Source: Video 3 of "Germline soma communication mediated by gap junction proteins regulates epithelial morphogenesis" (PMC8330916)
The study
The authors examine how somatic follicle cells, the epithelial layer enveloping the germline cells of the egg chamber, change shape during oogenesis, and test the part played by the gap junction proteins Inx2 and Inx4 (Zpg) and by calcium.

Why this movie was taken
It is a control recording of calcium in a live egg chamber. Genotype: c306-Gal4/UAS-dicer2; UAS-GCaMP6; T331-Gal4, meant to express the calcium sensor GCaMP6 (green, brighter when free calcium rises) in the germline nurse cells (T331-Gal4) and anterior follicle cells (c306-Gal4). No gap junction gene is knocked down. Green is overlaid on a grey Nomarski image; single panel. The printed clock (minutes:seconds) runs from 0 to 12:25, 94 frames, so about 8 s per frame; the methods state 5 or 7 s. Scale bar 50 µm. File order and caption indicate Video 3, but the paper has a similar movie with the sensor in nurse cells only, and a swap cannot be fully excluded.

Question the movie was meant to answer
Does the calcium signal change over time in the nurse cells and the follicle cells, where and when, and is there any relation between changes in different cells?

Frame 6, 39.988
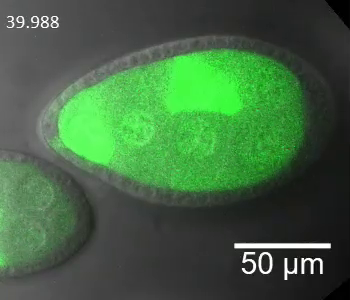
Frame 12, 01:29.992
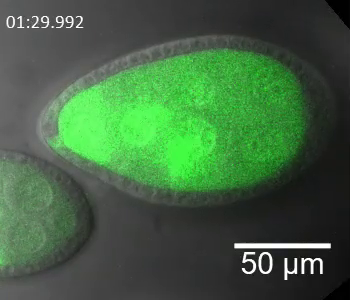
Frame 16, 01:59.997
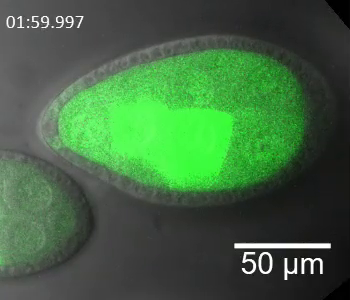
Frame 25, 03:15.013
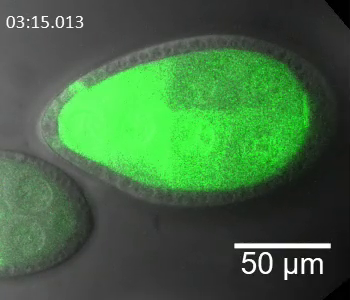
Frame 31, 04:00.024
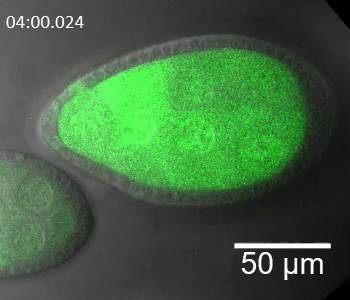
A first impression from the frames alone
Follicle cells respond only with tip nurse cell firings, and the responding set changes and widens. Seen: the tip nurse cell fires three times (from about 25, 170 and 275 s). A follicle spot on one side of the tip rises with the first, a follicle cell on the other side with the second, and cells on both sides with the third. No clear follicle response occurs at other times. The first spot stays flat during the second firing although the nurse cell is equally saturated, which argues against simple spill. Established: Inx4 in the germline and Inx2 in follicle cells can form heterotypic junctions. Inference: coupling is local and gated, so that each firing recruits follicle cells depending on their own refractory state or junction opening. An alternative is that a follicle cell rise triggers the nurse cell. The changing responders are not explained by a fixed conductive link.

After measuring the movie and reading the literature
Calcium flashes pair nurse cell with nearby follicle cells
In one fly egg chamber, the front nurse cell lit up with calcium three times, and each time the follicle cells that lit up with it were those on the side where the nurse-cell signal began, so a different group responded each time.

What could not be tested comes first: cause and direction. Sampling is 5-10 s, both tissues carry one colour, and S2, the only comparable second movie, argues against tight coupling.

The egg chamber is a germline cyst wrapped in follicle cells. The first reader saw three firings of the front nurse cell, each with a different set of follicle cells. That is in the pixels. Nurse-cell onsets fall at 0:25, 2:50 and 4:35. Lower follicle cells respond to the first (19 to 97), one upper cell to the second (24 to 112), and cells round the tip to the third (29 to 136 below, 34 to 90 above). The best control is internal: the upper cell is flat in firing 1 and the lower cell flat in firing 2, although the nurse cell beside each is at its ceiling. Optical spill and drift fail as main explanations. 'Widening' is weak with three events.

The first reader missed one thing. The nurse-cell signal starts from a different side each time: lower wall, upper wall, tip. The responding follicle cells sit on that side in 3 of 3, and the angles hold over four masks. Yet most of this nurse cell's edge, about 146 of 203 pixels, faces follicle wall, so three matches are suggestive only. The simplest reading is local co-initiation at one contact patch. A common refractory time fits poorly: the upper cell re-fires after 105 s, the lower is silent after 145 s.

Which tissue leads is open. Onsets share a frame in 3 of 3. One lower cell's second step lags the nurse cell by about 35 s. Follicle cells can fire alone beside zpg-depleted, silent nurse cells in S5. In S2, 1 of 7 follicle onsets paired with a rise in the adjacent nurse-cell region, and 0 of 2 nurse firings near the anterior follicle spot raised it. So 'only with nurse firings' holds for the anterior cells of this chamber, not generally, and follicle-first triggering is less likely.

The source paper uses this recording in Fig 8B, marks the upper cell as following the nurse cell and calls the third event coincident. Its 175 s panel already shows that follicle cell bright. For another chamber its legend describes nurse signal spreading from the follicle side, and its discussion proposes infrequent, calibrated transmission. The group's earlier paper reports random follicle initiators and silent polar cells.

The observation stands, gating is possible but not needed, and the side match is a modest addition from one chamber. Junction involvement here is inferred.

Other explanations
Optical spill, about 5% for the main FC events: each spot is flat in the firing it skips while the adjacent NC is clipped, and S4 shows no cell-shaped FC event. Against me: blur near the edge is real. One S4 wall ROI overlapping the border rose from 22 to 65, so the weak outer-wall ROIs here may be spill.
Gating or refractory state (first reader), about 15%: a common refractory time does not fit, since the upper FC re-fires 105 s after its onset while the lower FC is silent 145 s after its own. Cell-specific gating remains possible.
FC-first triggering, about 25%: for it, wave entry side and autonomous FC events in S5. Against it, most S2 FC onsets (6 of 7) evoked no rise of 15 units in the adjacent NC ROI, and the late second step in firing 1.
Common trigger such as contraction or handling, about 10%: no image shift at onsets; small forces are invisible.
Independent events meeting by chance, about 5-10%: 3 of 3 same-frame onsets on a quiet baseline argue against it; S2 independence argues for it. The side match alone is weak at n=3.
Display clipping hides true NC amplitude, so a graded threshold (stronger firing recruits more FCs) cannot be excluded.

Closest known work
Nearest: PMC8330916 (source, opened): same recording in Fig 8B; reports NC-FC coincidence, infrequent calibrated transmission, and one FC-side entry in another chamber. Left as new: the responders change over three successive firings of one NC, and in 3 of 3 they match the side where the NC signal begins.
PMC5256874 (opened in passages): FC calcium waves start in a random subset of 1-2 follicle cells, spread through Inx2, never involve polar cells; nurse-cell signalling proposed as a trigger. Same: changing FC initiators, silent polar cells. Differs: no germline sensor.
PMC2631599 (abstract only): Inx2 lies apically between follicle and germline cells.
PMC5317010 (abstract only): local spikes and waves in wing discs.

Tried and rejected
Spill as the main cause: rejected by reciprocal flat controls. A common refractory period: does not fit the intervals. Spliced frames or drift: clock advances steadily with regular skips, shift at most 0.2 px. Resolving the order from skipped frames via Fig 8B: its panels correspond to frames already in the movie. Generalising 'only with nurse firings': rejected by S2. Entry-side measure as a mask artefact: rejected, angles stable over 4 masks. A bright sliver at the posterior edge (frames 25, 58, 75, 88) is of unclear cell identity and has no tip onset in the same frame; 'no follicle response at other times' holds only for the anterior cells. Six literature searches gave nothing closer.

